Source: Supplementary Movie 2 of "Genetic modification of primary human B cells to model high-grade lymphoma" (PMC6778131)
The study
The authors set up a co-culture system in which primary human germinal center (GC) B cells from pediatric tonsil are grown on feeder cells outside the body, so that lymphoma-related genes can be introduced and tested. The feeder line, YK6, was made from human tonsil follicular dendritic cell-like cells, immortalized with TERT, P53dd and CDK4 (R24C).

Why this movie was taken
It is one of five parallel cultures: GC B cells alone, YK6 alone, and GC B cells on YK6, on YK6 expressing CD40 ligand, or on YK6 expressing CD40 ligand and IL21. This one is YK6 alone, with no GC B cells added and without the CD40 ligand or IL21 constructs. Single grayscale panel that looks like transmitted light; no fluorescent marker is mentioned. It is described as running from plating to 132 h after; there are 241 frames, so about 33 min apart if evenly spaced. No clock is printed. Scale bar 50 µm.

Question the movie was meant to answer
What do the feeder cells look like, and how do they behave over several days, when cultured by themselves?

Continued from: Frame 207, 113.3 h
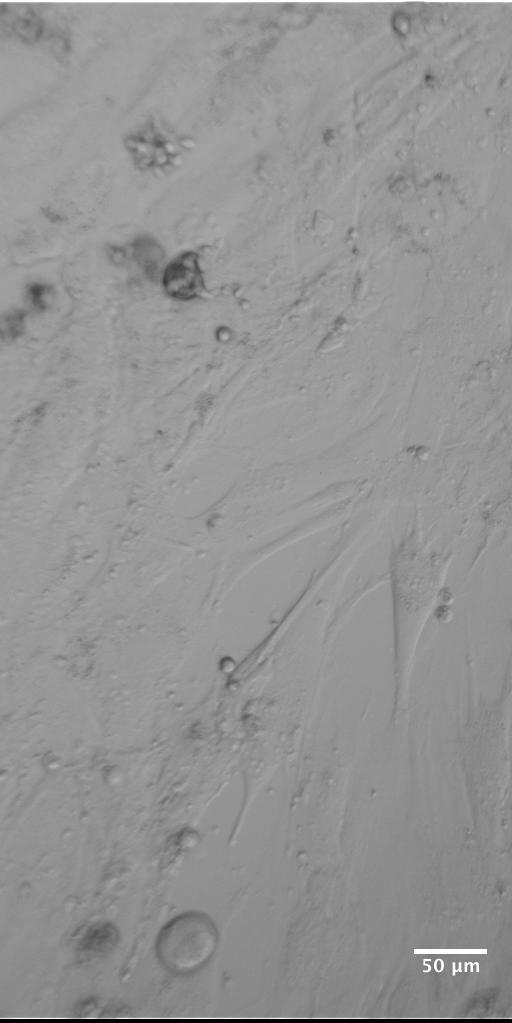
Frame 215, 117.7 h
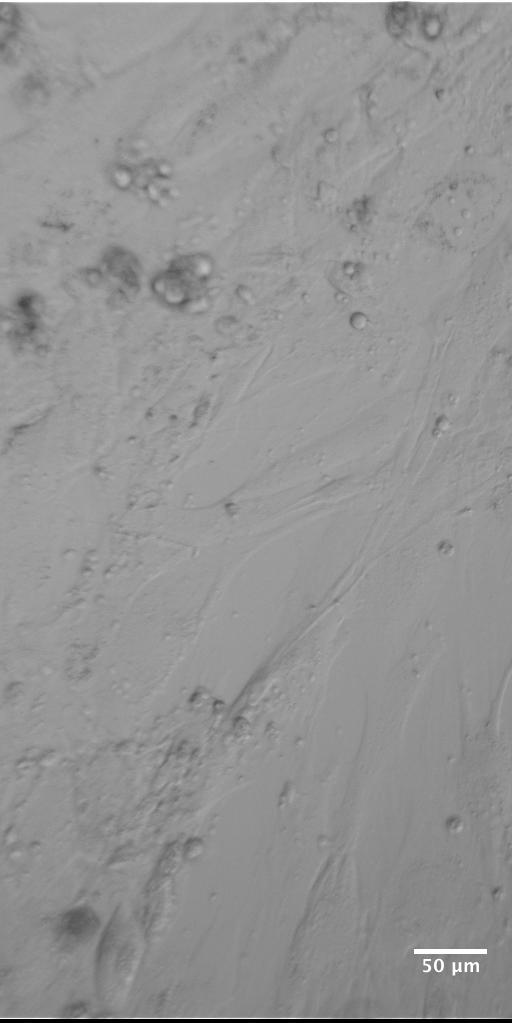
Two YK6 feeders round up or respread, which shows again that a spherical shape here need not mean death. The long triangular feeder becomes a smooth sphere about 35-40 µm across by 113.9 h, is notched and lobed at 115.0 h and is flat and granular by 115.5 h. Rounding, bulging and flattening within about two hours repeat the course of the feeders that divided earlier, so mitosis is likely, although any daughters are too flat to separate.

The persistent sphere becomes smaller by 115.0 h, blebs at 115.5 h, then flattens into a pointed spindle about 70 µm long by 117.7 h, so it was probably a living cell that regained adhesion.

By contrast, the dark contracted cell stays compact until 115.0 h, then swells into large blebs, which strengthens the death reading. The bead cluster above it also persists without spreading. An upper-left sphere rounds or drifts in by 115.0 h, becomes lobed at 117.2 h and is gone by 117.7 h.

The bead pair splits as the triangle rounds: one bead stays beside that cell and lies on its flattened surface at 115.5 h, while the other is carried about 150 µm away. Beads are thus handed along by whichever feeder holds them.

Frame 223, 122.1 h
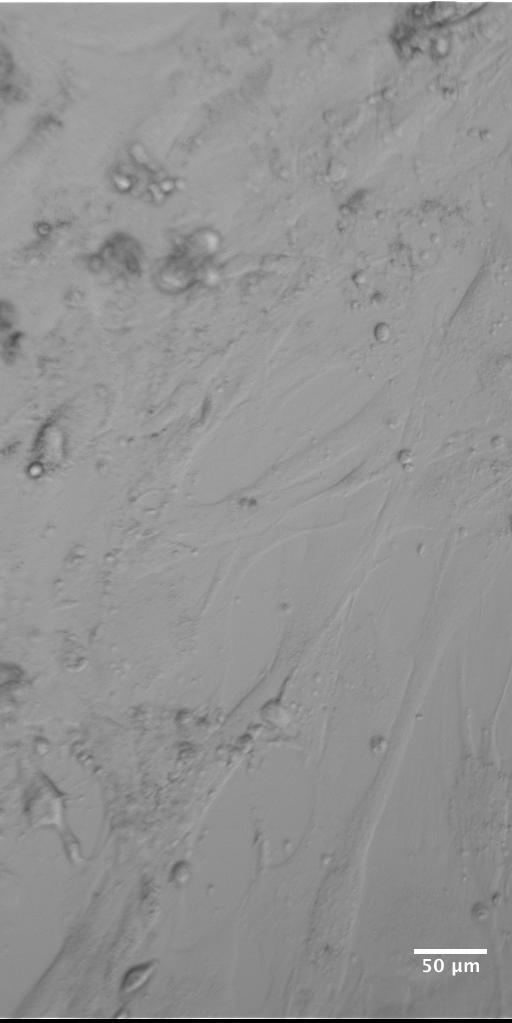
The YK6 stroma keeps crawling while several cells contract beside it. The persistent sphere's pointed spindle flattens into the layer by 119.3 h, which strengthens the case that it was a living cell regaining adhesion. Toward the lower right, one or more feeders draw out into a long, straight stream, probably by actomyosin-driven extension along neighbours, while a rounded gap opens beside it.

At the lower left, an angular body stands up between 120.5 and 121.5 h and has a longer tail by 122.1 h. It is probably a feeder retracting in place; starting death or respreading are both possible. Another contracted body appears farther up by 122.1 h.

The blebbed cell keeps its large blebs without breaking up, and the earlier bead cluster also stays put. A germinal center's macrophages would normally engulf such remains; here they linger, with no clear uptake by feeders. A blurred dark body drifts out past the bottom edge by 120.5 h, so it was probably detached.

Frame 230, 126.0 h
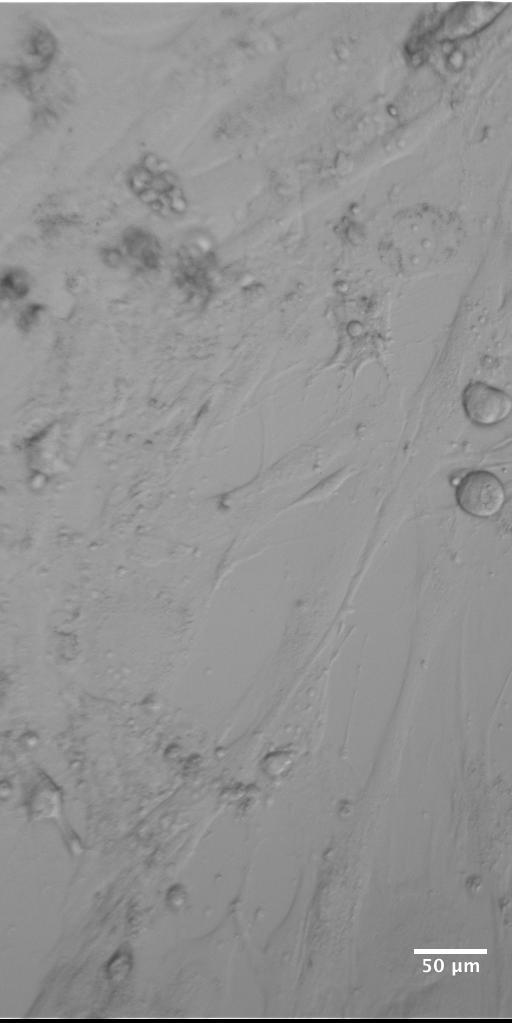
The blebbed YK6 cell is now losing its large blebs. They persist through 124.8 h, then the lower one fades at 125.4 h and is gone by 126.0 h, leaving a ragged, granular mass. Without phagocytes to clear it, a dead cell often goes on to rupture its membrane, so secondary necrosis is probable, although blebs may have retracted or shed.

Beside the right edge, two smooth bodies, faint at 123.2-124.3 h, become sharply outlined spheres about 30-35 µm across. Streaks beside the lower one suggest a feeder rounding in place, but settling or drifting in is possible. They lie roughly 60 µm apart, so I cannot call them daughters.

Nearby, a granular feeder contracts by 125.4 h and by 126.0 h shows a scalloped margin with thin attached points, probably from pulling against remaining adhesions; a bead appears drawn in with it. The upper contracted body at the left flattens, favouring respreading, while the lower angular one stays tethered.

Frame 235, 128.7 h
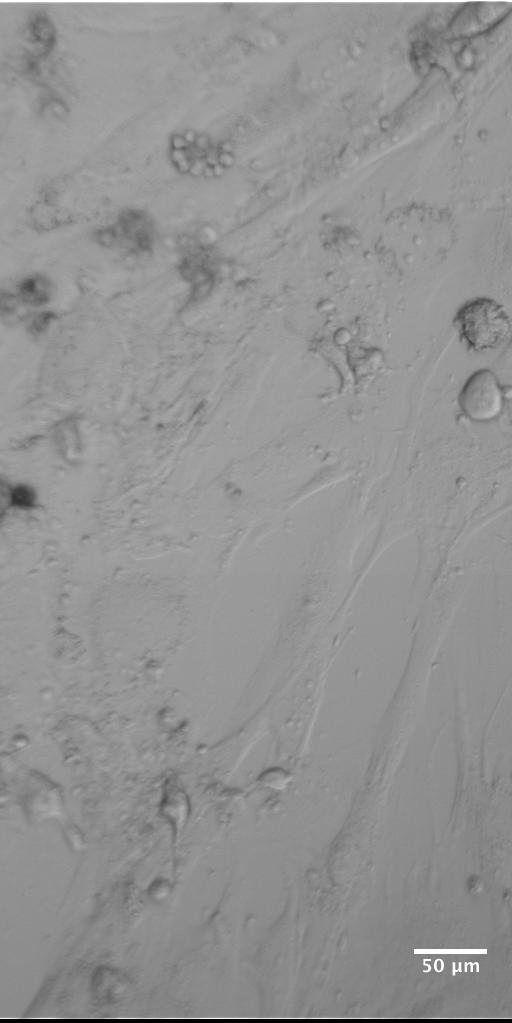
The YK6 stroma is still crawling, with individual feeders rounding, contracting or blebbing within it. Beside the right edge, the lower smooth sphere holds its shape through 126.5 h, but by 127.0 h loose clusters of beads occupy its place, and these shrink and flatten by 128.2 h. About two hours of rounding, sudden blebbing and rapid loss of relief is the course seen in feeders that divided earlier, so mitotic exit with respreading is at least as likely as death by fragmentation; no daughters are resolved. Its neighbour goes from round to teardrop and back without a furrow. By 128.7 h a dark, ragged body abuts it, either a blebbing cell that drifted in or a feeder contracting there.

The scalloped feeder keeps pulling its thin attachments inward and becomes a small, branched remnant, consistent with sustained actomyosin contraction, perhaps before death. A teardrop-shaped feeder with a tail stands up at the lower left between 127.0 and 127.6 h, still apparently tethered.

The upper bead cluster turns and travels about 35 µm intact, so its pieces remain stuck together and are probably carried by the moving layer. The central stream meanwhile separates into distinct spindles.

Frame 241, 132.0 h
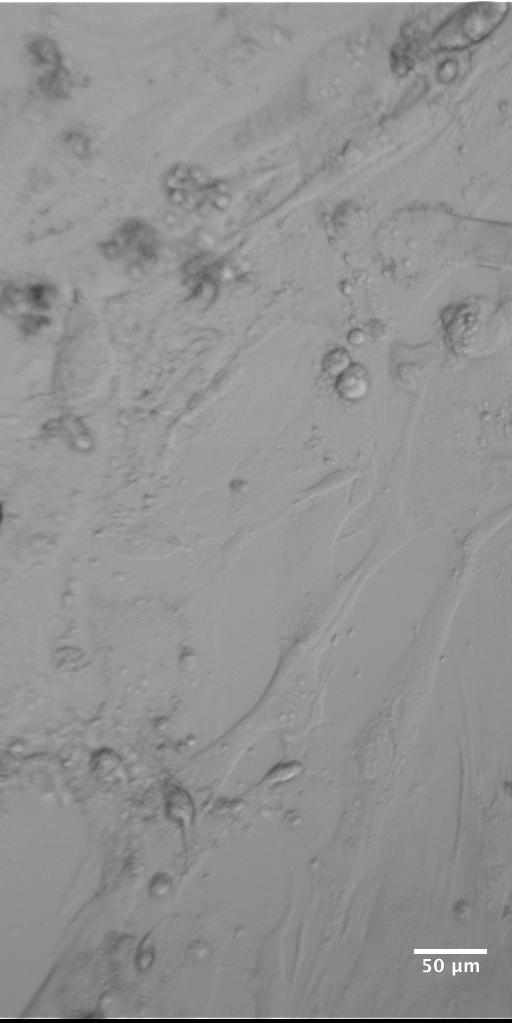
The YK6 feeders end the movie still contractile and motile, with contacts strong enough to deform one another. Beside the right edge, the smooth sphere draws out a neck to the ragged body by 129.2 h, stretches between it and the branched remnant at 130.3 h, then becomes a tailed teardrop at 130.9 h. Shape changes this quick suggest a living cell using cortical actomyosin, though passive pulling could contribute.

By 131.4 h the teardrop is gone and two spheres about 20-25 µm across sit at the remnant. They are probably the remnant's lobes, already visible there at 129.2 h, rounding or blebbing; a faint flat body nearby may be the teardrop respreading. Without a cleavage furrow, I cannot call the spheres daughters.

At the left, a flat feeder gradually gains a sharp outline, becoming a roughly 70 µm oval, probably by early retraction. Spread spindles remain around these cells at 132 h. YK6 stroma therefore persists without B cells: its cells keep crawling, at least one divided in full view at 20.9-21.5 h, several more probably divided, and a few apparently died.

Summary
YK6 feeders are adherent stromal cells that crawl, align, divide and sometimes die, pulling on adhesions they keep making and breaking. At 0 h they are flat, sparse spindles among small, round, loosely held bodies. From about 8 h they gather into a lengthwise bundle, clear by 13.8 h, which loosens from about 22 h and is re-formed by 60 h, so alignment is local and reversible. From 17 h, feeders repeatedly round up, bleb and flatten within one to three hours. One is a completed division: a spindle rounds at 20.9 h and is two joined cells at 21.5 h that draw apart. Bars resembling metaphase plates at 41.2 and 58.9-59.4 h, and two small touching bodies at 62.7 h, make others probable. Some cells instead stay round for over ten hours: one flattens at 53.4 h, a sphere first seen at 86.9 h becomes a spindle at 117.7 h, and an older bottom-edge sphere blebs and collapses at 85.2-88.0 h. Others probably die: a granular cell blebs from 111.7 h and remains a bead cluster, while a feeder that contracted at about 112 h swells into large blebs and loses most of them by 126 h. Spread spindles remain at 132 h, although debris is more conspicuous.

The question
The movie answers most of this. The cells are thin, granular spindles (0 h) that form changing streams (60.0, 117.7 and 132.0 h), stay largely attached and proliferate. They also round up without B cells or the added CD40 ligand and IL21, and loose spheres and clusters move with the layer (103.4 and 117.7 h), so round, moving bodies in co-culture need not be lymphocytes. Growth and death rates are not answered: flat daughters are nearly invisible, objects drift in and out of one field, and nuclei are unmarked. Testing B-cell support needs the parallel cultures.

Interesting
1. Brief and long rounding probably differ. Rounding for one to three hours followed by blebbing and flattening fits mitosis, and one division is certain. Rounding for ten hours or more (39.6-52.8 h; 86.9-116.6 h) might be stalled mitosis ending in slippage, or poor adhesion; this is a guess. A histone reporter, with membrane labelling, would show plates, daughters and extra nuclei.

2. Feeders die singly despite P53dd. Blebbing and break-up without respreading (from 111.7 h) fit p53-independent apoptosis, and later bleb loss in the neighbouring cell fits secondary necrosis. Because dividing feeders bleb too, blebbing alone is not evidence of death; failure to respread is. Death is likely; its pathway is a guess. A caspase-3/7 reporter, annexin V and propidium iodide would separate these. Imaging stress should be checked in unilluminated wells.

3. Remnants persist and move. The bead cluster lasts from 113.3 h, later moving about 35 µm intact, and a bead pair splits between feeders at 113.9 h, so feeders probably carry debris without quickly clearing it. Transport is moderately certain; poor clearance is tentative. Tracking inert beads on labelled feeders, and feeding them pH-sensitive apoptotic cells, would test both.

